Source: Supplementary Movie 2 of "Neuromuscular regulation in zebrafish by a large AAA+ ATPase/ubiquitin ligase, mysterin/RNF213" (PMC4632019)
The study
Mysterin is a very large protein with AAA+ ATPase modules and a RING finger ubiquitin ligase domain, known as a risk factor for moyamoya disease. The authors inject zebrafish eggs with an antisense morpholino (MO) that blocks splicing of mysterin-α, and ask what the protein does outside blood vessels.

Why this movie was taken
It is one of three touch tests of swimming motility: control MO (5.1 ng), low-dose mysterin-α MO (1.7 ng) and high-dose mysterin-α MO (5.1 ng). This is the low-dose one. The larva was injected at the 1–4 cell stage, had its chorion removed by hand at 1 day, and is filmed at 60 h post-fertilization while given a tactile stimulus. Single greyscale view with no fluorescent marker. The frames shown carry no labels, clock or scale bar; frame rate and pixel size are not given, and the paper does not describe the tool used for touching.

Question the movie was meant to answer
How does a larva given the low dose of mysterin-α MO respond to touch, and how does it move?

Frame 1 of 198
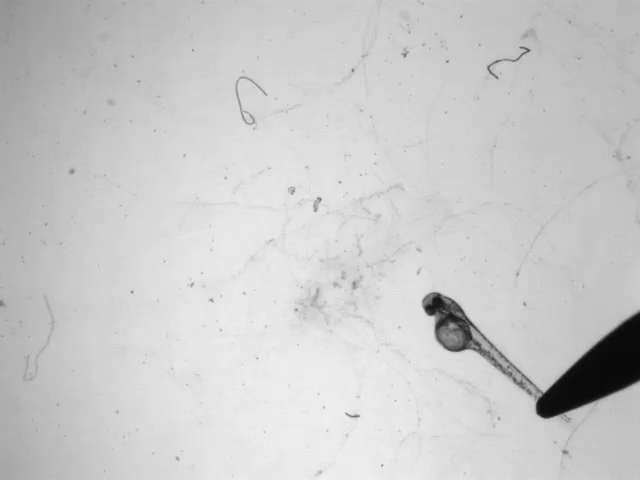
The larva is a sensory-to-motor circuit at rest, about to be tested from its tail. In zebrafish of this age, touch on the tail excites mechanosensory neurons, mainly Rohon-Beard cells, whose endings branch in the skin. Their signal reaches spinal interneurons and hindbrain reticulospinal cells such as the Mauthner neurons. Motor neurons then drive the segmented trunk muscle, usually giving a fast bend followed by left-right alternating tail beats that push the fish away. Swimming therefore needs working skin sensation, central wiring, motor axons, neuromuscular synapses and contractile muscle. The low mysterin-α MO dose asks whether partial loss of the protein weakens this chain, although a touch test alone cannot say which link fails.

The larva has built the basic body needed for the response: a head with a darkly pigmented eye, a large round yolk that still feeds it, and a straight trunk and tail dotted with melanophores. Low dose has caused no gross curvature that would by itself hamper swimming. The trunk is unbent, so no escape contraction is visible yet. The probe overlaps the tail near its end, probably at or just before contact, but its silhouette hides the touch point, and one still frame cannot show whether the stimulus has begun.

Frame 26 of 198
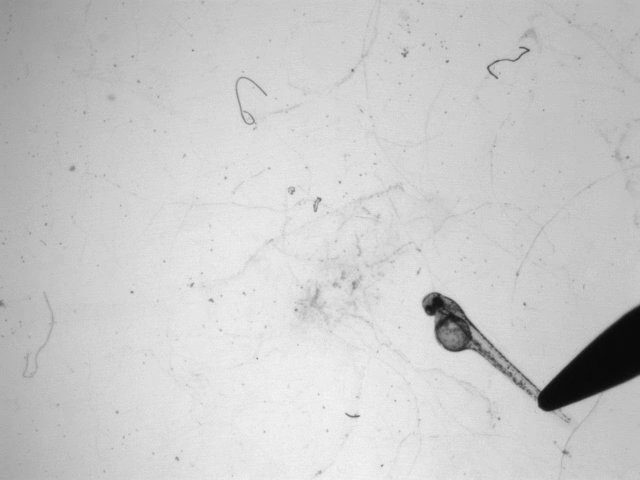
The larva stays quiescent: its head, yolk and trunk hold the same position and the tail stays straight, with no bend or tail beat in any of these frames. The probe tip shifts slightly over the tail, yet the tail tip emerging beyond it is not pushed aside. The probe is therefore probably still above the fish or only brushing it, so the Rohon-Beard endings in the skin may not have been driven to threshold.

That makes this stillness weak evidence for a touch-response defect. At about 60 h, zebrafish in general have outgrown the spontaneous coiling of the first day and mostly lie still between stimuli, so a healthy larva could look the same. If firm contact has in fact been made, a sensory, central or muscle failure would all fit equally well. A clear tail displacement by the probe, or a sudden trunk bend, is needed to tell these apart.

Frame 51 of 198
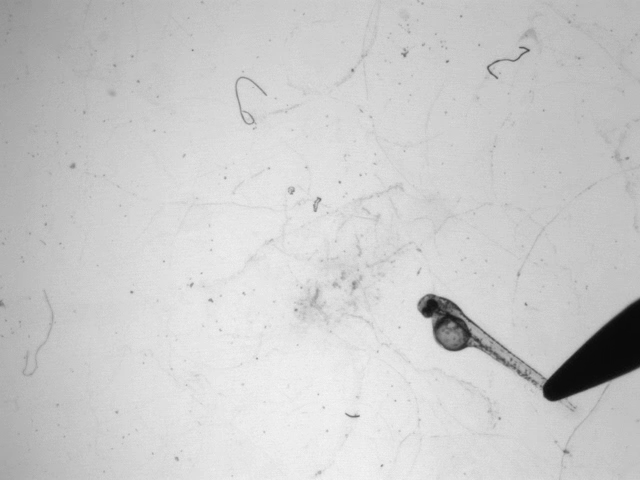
The larva is now being moved by the probe and has not yet answered with a swim. As the tip sweeps across the tail, the tail goes with it, slowly at first and further by the latest frame. The head swings slightly the other way, so the fish pivots around its heavy yolk like a stiff rod. The eyes also come closer to overlapping, suggesting a slight roll onto its side. The trunk stays straight, with no one-sided muscle contraction, so the turning is probably passive.

This gives the tail displacement missing earlier: the probe is now mechanically coupled to the fish, so the skin endings are probably being deformed. The lack of a bend therefore carries more weight, but is not yet proof of a defect. A slow push may excite touch neurons less well than a quick tap, and the threshold for escape may not have been reached. Sensory, central and muscle causes remain equally possible.

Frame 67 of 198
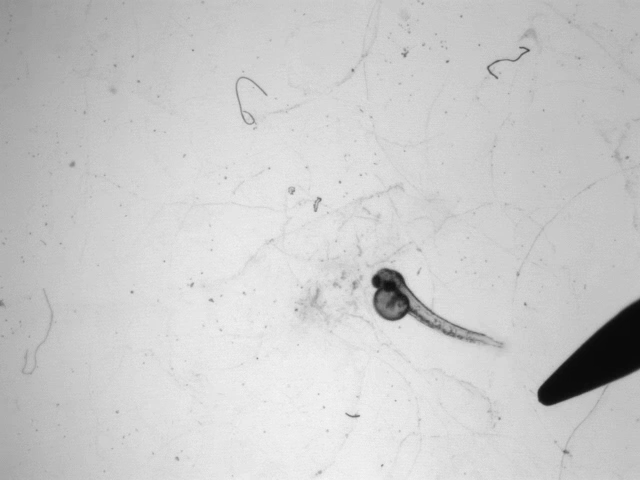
The larva now answers the touch with active swimming, so its chain from skin to muscle conducts from end to end. While the probe is still on the tail, the trunk bows slightly, then curves clearly away from the yolk side. The tail slips free, and the trunk goes on to repeat that first-side bend twice more at roughly five-frame intervals. Just before the last of these it bends clearly to the opposite side, mainly in the rear trunk. The fish moves head-first away by about a third of its body length. Because the probe hardly moves and no longer touches the fish, this movement must come from its own muscle, probably through motor neurons firing in alternating bursts.

A complete block in touch sensation, central wiring, synapses or contraction is therefore unlikely at this dose. The opening is nevertheless mild: no trunk bend here exceeds about 30 degrees and no frame holds a tight C-shaped turn, whereas the control larva, swept more briskly by its probe, curls through roughly 150 degrees almost at once. Weaker drive or muscle, a gentler stimulus, or bends seen partly edge-on in a tilted body could each explain this. The eyes alternately separate and overlap, so the body does roll as it bends, perhaps because the bulky yolk makes balance poor.

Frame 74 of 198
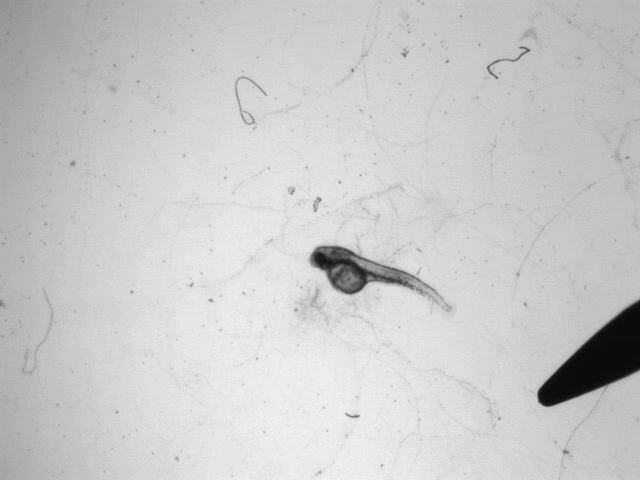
The larva keeps swimming and now bends clearly to both sides, so muscle on left and right is probably being recruited in turn. The trunk starts curved away from the yolk side and straightens. Its front then curves the opposite way while the tail still lags, and this bend deepens along the trunk to about 50 degrees. The trunk next becomes nearly straight as the fish tips onto its side, and then bends to that same opposite side again. By the latest frame the second bend sits mainly in the tail. The front leading the tail is what pushes water backward, and the larva advances by roughly a quarter to a third of a body length with the probe still and out of contact.

In zebrafish, such waves come from spinal circuits in which inhibitory interneurons crossing the midline keep the sides alternating, with a delay down successive segments. No clear first-side bend separates the two opposite-side ones. It was either weak or seen edge-on while the fish lay tipped, because a sideways bend in a fish on its side runs along the line of view. Continued rolling therefore makes bend size hard to judge here, and these frames cannot decide whether one side's muscle is weaker.

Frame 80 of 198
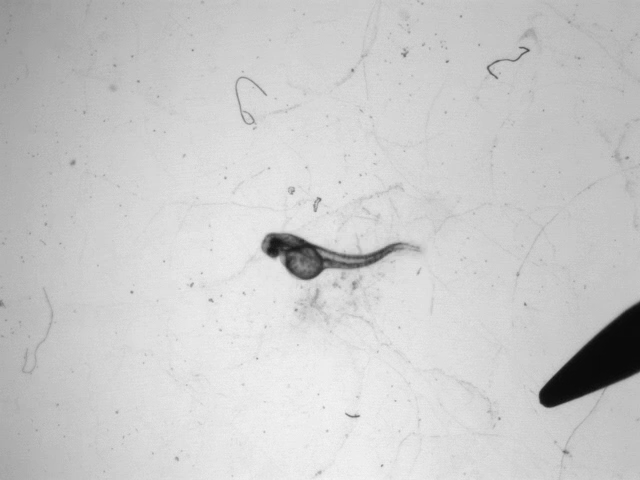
The larva sustains its swim well after the probe has left the tail, so its spinal circuits are probably still generating rhythm from the original touch. Trunk muscle deepens a broad bend to one side, reaching about 80 degrees. That bend then travels into the tail as the anterior trunk straightens, and by the latest frame most of the trunk curves the opposite way. The body advances about a quarter of its length, as expected if the travelling wave supplies thrust.

The larva also rolls: it lies partly on its side, turns until both eyes separate and the yolk lies along the midline, then tips back. The nearly straight trunk with a kinked, dark tail tip early on may therefore be a sideways bend seen edge-on, not a pause in contraction. Lack of an inflated swim bladder at this age is unlikely to be the whole explanation, because the control larva of the same age keeps both eyes apart and its yolk beneath it through most of its escape. Its yolk is also clearly smaller for its body length. The bulkier yolk of this larva, perhaps reflecting slower development, probably makes it less stable; a fault in balance control is also possible, and one fish per dose cannot link either to the morpholino.

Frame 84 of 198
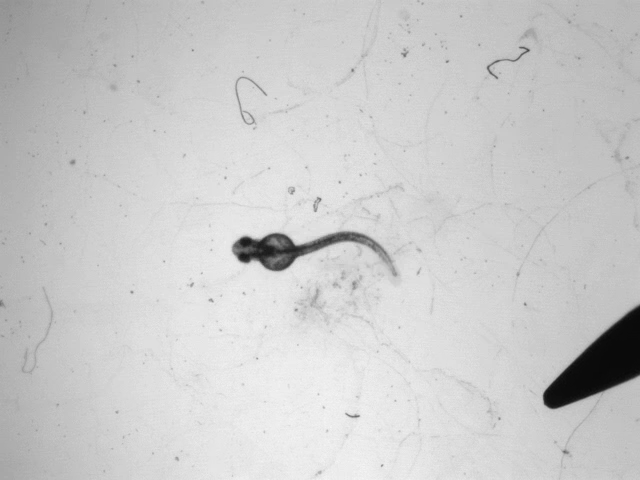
The larva completes another change of sides, so its spinal circuits still pass drive from one side's muscle to the other, with no renewed touch. The old bend first tightens into an upward flick at the tail tip and stays there while the anterior trunk begins curving the opposite way. This new bend then takes over, and by the latest frame it has spread through the rear trunk and tail, making a strong sideways hook. The delay from front to back again fits motor neurons firing in sequence along the segments.

The head advances by about a seventh of a body length while the larva rolls from its side until both eyes separate and the yolk sits astride the midline. In this posture the bend lies close to the plane of view, so its size, about 85 degrees, is more trustworthy: axial muscle clearly can bend the tail strongly. Gross paralysis is therefore unlikely, though endurance is still untested. The roll may be passive, driven by tail forces on an unbalanced body, or partly a righting response.

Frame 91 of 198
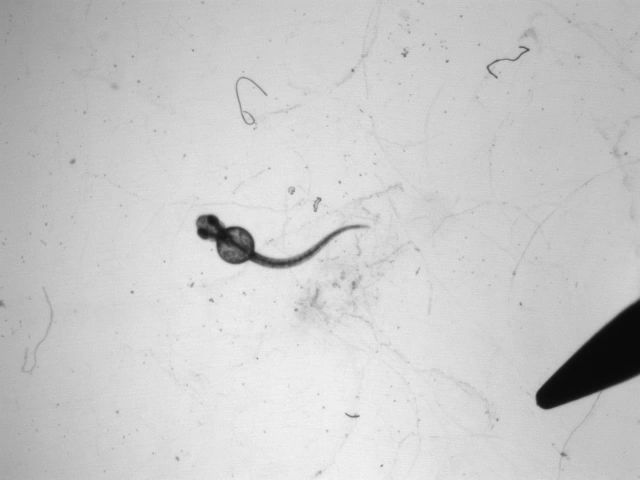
The larva runs through a little more than one full tail-beat cycle, so its spinal rhythm is still going with no new touch. The tail hook unwinds as the anterior trunk bends the other way. That bend travels back into an opposite tail flick, a new bend on the first hook's side replaces it, and by now the anterior trunk has reversed again. The second hook is shallower than the first, about 60 degrees against 85, but the flick between them reaches about 85 degrees, so neither side's muscle is dropping out.

The head swings from side to side with the anterior bends, probably as recoil from the trunk, while the body advances about a quarter of its length. The larva rolls partly onto its side mid-cycle and returns to both eyes apart over a centred yolk. This timing favours a roll coupled to the beat over steady loss of balance. The two hooks come about five and a half frames apart and the bend can be followed through every step between them, so beats are probably not being missed between frames, although the beat cannot yet be put in cycles per second.

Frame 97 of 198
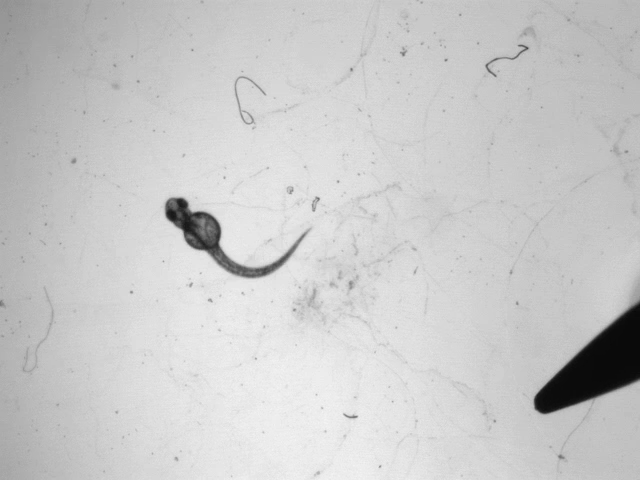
The larva completes a further full tail-beat cycle with the probe still and out of contact, so its spinal circuits are probably still producing left-right rhythm well after the touch. A broad bend to one side forms in mid-trunk and travels into the tail. The anterior trunk then curves the other way, that bend becomes a hook in the rear tail, and the first side takes over again to make the deep curve seen now. The body shape has come back to nearly where this cycle began, and the yolk has advanced fairly steadily by a little under a fifth of a body length.

The bend on the opposite side looks shallower, but the larva is rolled then, with the yolk off to one side, so foreshortening could explain it as well as uneven muscle force. The yolk returns to the midline as the first-side bend rebuilds. This repeat strengthens the case that the roll is coupled to the beat. No fading of the beat is visible yet.

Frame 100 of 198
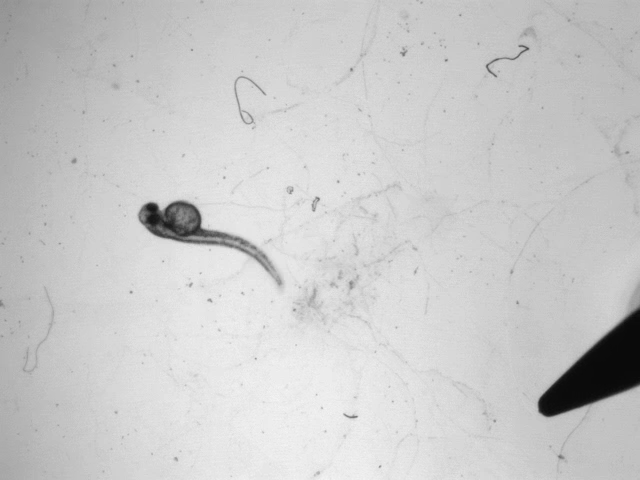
The larva completes another half tail beat with no new touch, as drive probably crosses from the motor neurons of one side to those of the other. The deep mid-trunk bend first moves into the tail while the anterior trunk straightens. The anterior trunk then curves the opposite way with only a trace of the old bend left at the tail, and now the rear trunk and tail have swung over to the new side. The front leads the tail again, so the segmental delay that makes thrust is holding, and the yolk moves forward by roughly an eighth of a body length at a fairly even pace.

As this bend builds, the larva tips until its yolk bulges to one side, repeating the link between roll and beat phase. Both eyes remain visible, so the roll is probably partial. The shallower new bend is therefore still poor evidence of weaker muscle on that side, because tilting foreshortens it and the wave may not yet have peaked.

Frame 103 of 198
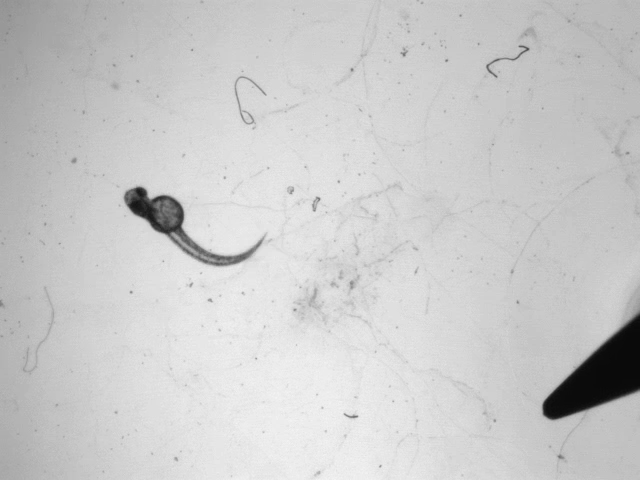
The larva completes the other half of its tail beat, so its spinal circuits have probably handed drive back to the first side's motor neurons. The anterior trunk curves toward that side while the tail still holds the old bend. The new bend then travels back through mid-trunk, and the tail swings over last, ending in an upturned tip. The head turns toward the new bend early, before the tail reverses, and the yolk advances by about a tenth of a body length at a fairly even pace.

The larva also rolls back as this bend builds, bringing its yolk closer to the midline, which again ties roll to beat phase. Taken with the previous cycle, each full beat occupies between five and six frames, so the rhythm is steady without renewed touch. Steady is not the same as normal. The control larva beats about every three frames early in its escape and gains roughly 0.35 of its body length per beat, whereas this larva has lately gained about 0.16. The distance gained per beat does not depend on frame rate, so each beat is probably yielding less thrust here, from weaker drive or muscle, or from the bulky, rolling body. If both movies share a frame rate, the beat is also slower.

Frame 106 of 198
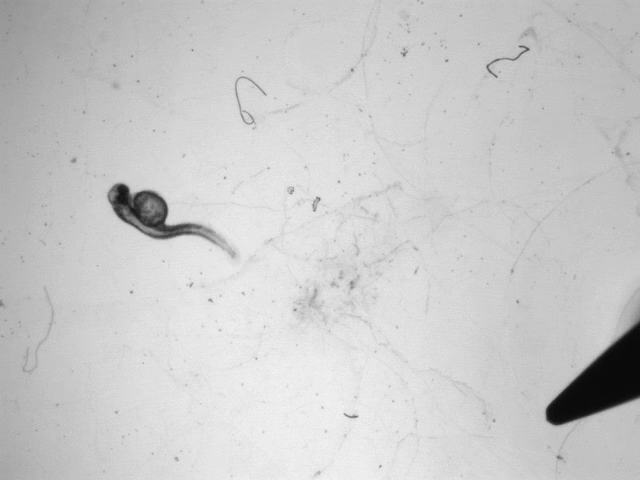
The larva swings its tail to the opposite side and has already begun the next beat at the front, so the spinal rhythm continues with no new touch. The old bend first shrinks to an upturned tail tip as the anterior trunk straightens. The trunk then bows the other way, and now the trunk beneath the yolk curves back toward the first side while the tail still holds the opposite bend. This S-shape places opposing bends at two levels at once, probably because different segments contract on opposite sides, although water drag and body stiffness also shape the tail.

The yolk moves forward by about a tenth of a body length, more slowly late in the interval, but rolling also shifts it, so this is weak evidence of slowing. The larva tips further than in the preceding beat: the eyes overlap and the yolk stands out to one side. Lateral bends would be seen edge-on in a fully rolled fish, so the clear S suggests a partial roll or a twist along the trunk. The beat still fits about six frames per cycle, without visible failure.

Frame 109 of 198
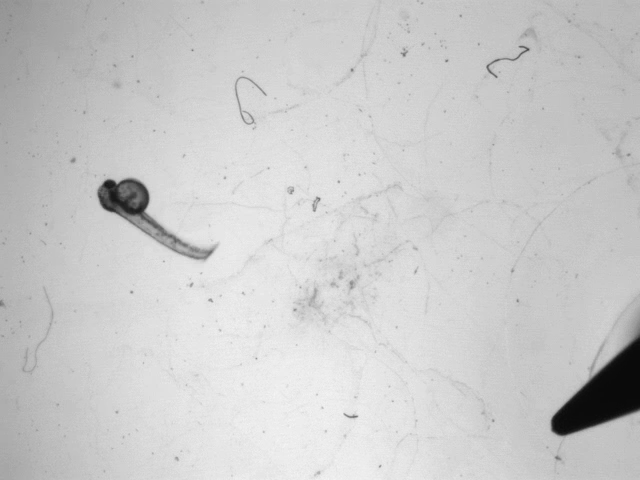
The larva finishes the first-side half of its tail beat, so its trunk muscle is still being driven in head-to-tail order without renewed touch. The bend that had begun beneath the yolk deepens in the rear trunk, sweeps the tail across into a strong hook, then survives only as an upturned tip while the trunk ahead of it nearly straightens. The yolk advances by roughly a tenth of a body length, faster once the tail sweeps, which argues that the earlier slowing was part of the beat rather than fatigue.

The yolk does not return to the midline as this bend builds, as it did in preceding beats. Roll is therefore not locked strictly to beat phase; this larva probably also drifts out of balance, which the control larva of the same age does not visibly do. The late, abrupt flattening, with a pigment stripe visible along the trunk, may partly be a bend seen edge-on in a tilted body, so it is poor evidence that contraction has stopped.

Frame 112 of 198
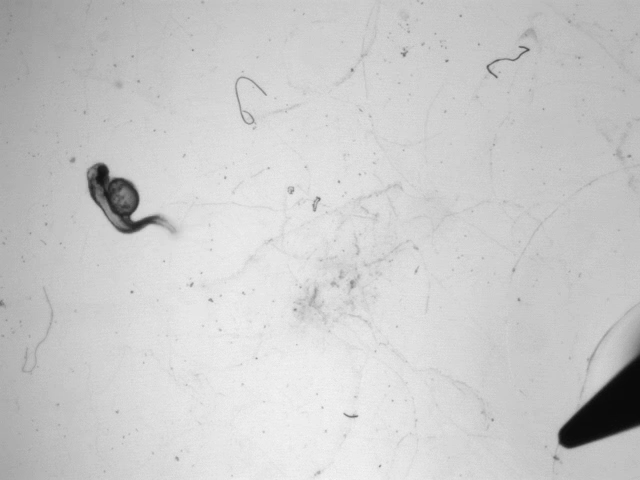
The larva starts another first-side bend, this time strong enough to swing its head, so its spinal circuits are still driving trunk muscle with no new touch (the probe drifts further away). The old bend's upturned tail tip disappears as the trunk straightens. The segments just behind the yolk then curve toward the first side while the tail trails in the opposite direction, and that anterior curve deepens sharply to make a strong S. This is the phase seen six frames earlier, so the rhythm has not slowed, and the blurred tail suggests fast motion.

The head and anterior trunk turn by roughly 30 degrees, yet the yolk advances by less than a tenth of a body length, so this part of the beat yields more turning than thrust. It could be recoil or a stronger one-sided burst from motor neurons; one beat cannot tell. The opposite-side bend shows mainly in the tail, but the yolk still stands out to one side, so tilt may hide part of it.

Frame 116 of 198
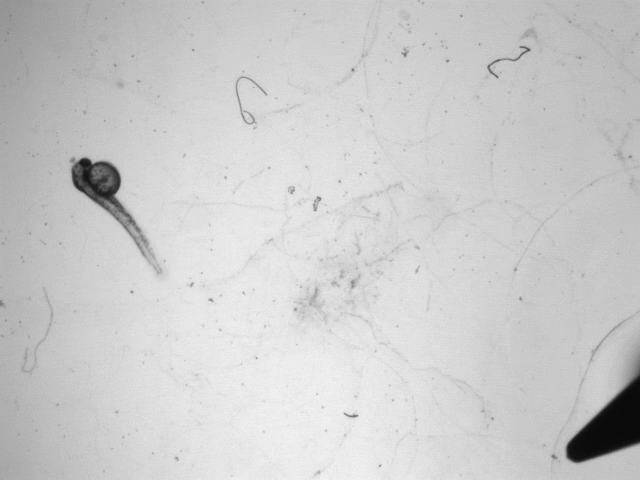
The larva carries its strong first-side bend through to the tail, so the segmental drive still runs from head to tail with no renewed touch. The bend moves into the rear trunk as an upswept hook, shrinks to an upturned tip, and disappears, leaving the trunk almost straight with a shallow curve toward the opposite side. The yolk advances by about an eighth of a body length, consistent with thrust from the travelling bend. The anterior body swings back part of the way, favouring recoil over a lasting steering turn.

The upturned-tip phase recurs six frames after the last, so the rhythm holds. The opposite bend is again weaker than the first-side bend, about 20 degrees against 100. The eyes overlap and the yolk stands out to one side, so roll could be hiding it; uneven muscle drive or a weakening bout are also possible, and one nearly straight frame cannot show that swimming is ending.

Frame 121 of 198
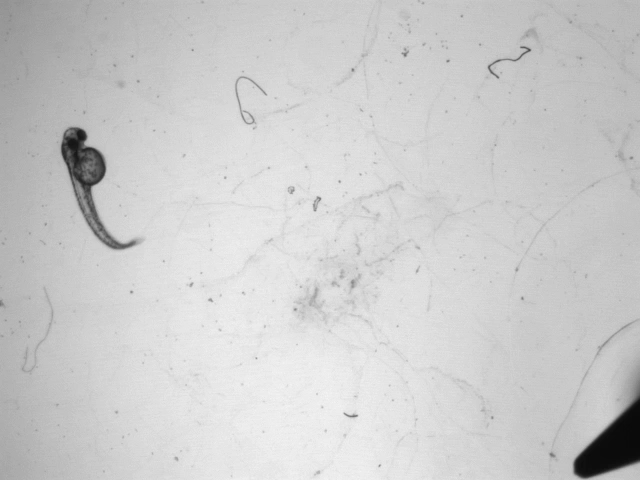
The larva drives another strong first-side bend from trunk to tail, so the nearly straight posture before it was a passing phase of the beat, not the end of the bout. Segments behind the yolk curve first while the tail still trails the opposite way. The bend deepens into a tight turn of about 130 degrees, moves into the rear trunk as a hook, and now remains as an upturned tail tip. This bend peaks about six and a half frames after the one before it, against about five and a half earlier, so the spinal rhythm may be slowing a little.

The head again swings sharply toward the bend, while the yolk advances only about a tenth of a body length, at a fairly even pace and more slowly than early in the swim. A repeated swing supports recoil, though stronger first-side drive could also turn the fish. The eyes separate as this bend builds, so the larva rolls partly back and the deep bend is seen more fully. The opposite bend, seen during greater tilt, remains hard to compare, leaving uneven muscle strength unproven.

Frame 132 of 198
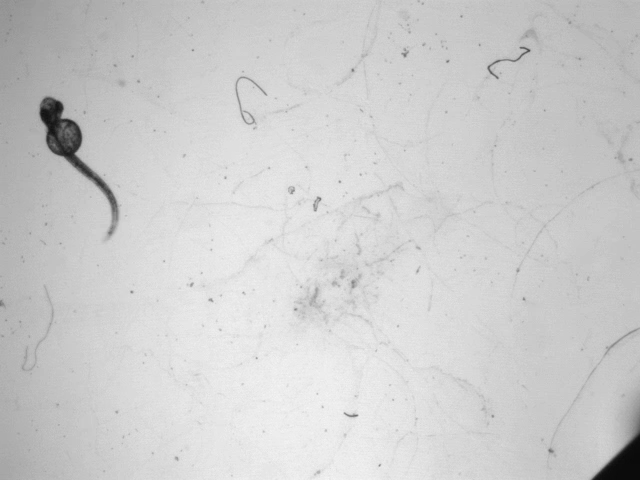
The larva beats through almost two more cycles without renewed touch, and muscle on the side opposite the first bends now makes a strong bend of its own. After the trunk straightens, segments behind the yolk curve toward the first side while the tail lags. That bend passes into a tail hook and shrinks to an upturned tip. The trunk then bows deeply the opposite way, through about 90 degrees, as the head swings, and this bend now lies in the tail.

As the opposite bend forms, the yolk comes back beneath the body axis, so the larva has partly rolled back and lateral bending shows more fully. This supports foreshortening as the reason the bend looked weaker before and argues against persistent one-sided weakness.

The rhythm is slowing. The first-side bends now peak nearly seven frames apart, and the change of sides to this opposite bend takes over four frames, where fewer than three sufficed earlier. The yolk advances under a fifth of a body length in eleven frames, about half the early pace. Slower drive from the spinal circuits is the simplest reading, and the deeper opposite bend may itself take longer to make. Muscle fatigue, rolling or vertical motion could also contribute, and the movie cannot tie the change to the morpholino.

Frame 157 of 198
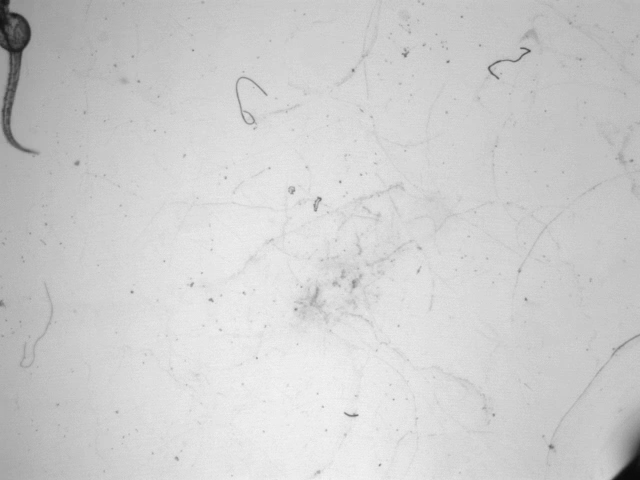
The larva keeps swimming until its head leaves the field, so the circuits started by one touch are probably still driving rhythmic muscle activity. Bends fall on alternate sides throughout, including opposite-side curves of up to about 130 degrees in the rear trunk and, later, a very strong first-side bend just behind the yolk. By now the trunk is nearly straight with a first-side flick left in the tail. Full-depth bends on both sides this late argue against either side's muscle failing.

The rhythm changes during this stretch. Beats first lengthen to about eight and a half frames, then return to about six, and the larva speeds up with them, from just over half its early pace to close to it. The yolk advances nearly 0.6 of a body length overall. Slowing and recovery together argue against progressive fatigue; spinal drive probably fell for about two beats and rose again. The larva is also upright here for most of the time, with its eyes apart, so the equal depth of left and right bends can be read more directly than before. The head swings toward the strong first-side bend, again fitting recoil.

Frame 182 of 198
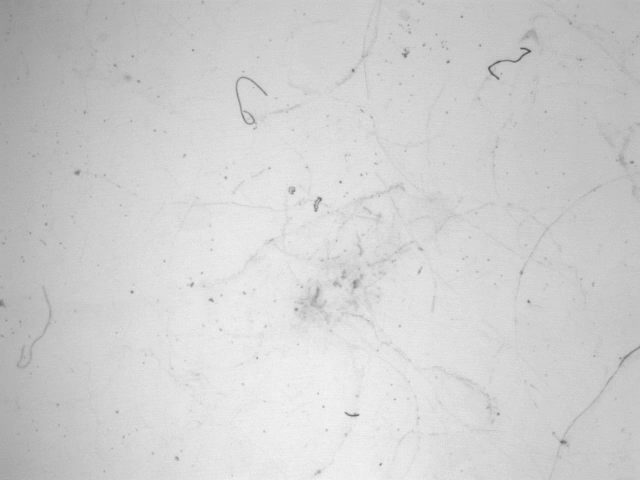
The larva swims out of view still beating, so the one touch has driven a bout that outlasts the recording field. As the yolk leaves, the tail swings nearly crosswise in a strong first-side bend. The rear body then bows to the opposite side and flicks back repeatedly, the opposite bow returning about every six frames, until only a curved tail tip crosses the edge and the field empties. Muscle on both sides is therefore probably still being recruited by spinal circuits at the end, at close to the usual rhythm, with no visible failure or renewed touch. Too little body remains to measure thrust.

The empty field cannot show when the bout stopped. Overall, this low-dose larva senses touch, alternates its bends and sustains an escape swim of about twenty beats, so any mysterin-α loss here has left the motor chain functional. It is not normal in vigour: the control larva turns tightly at once and clears its field within about thirty frames of its first bend, whereas this one takes over four times as long, though its path is also longer. How completely splicing was blocked is not visible.

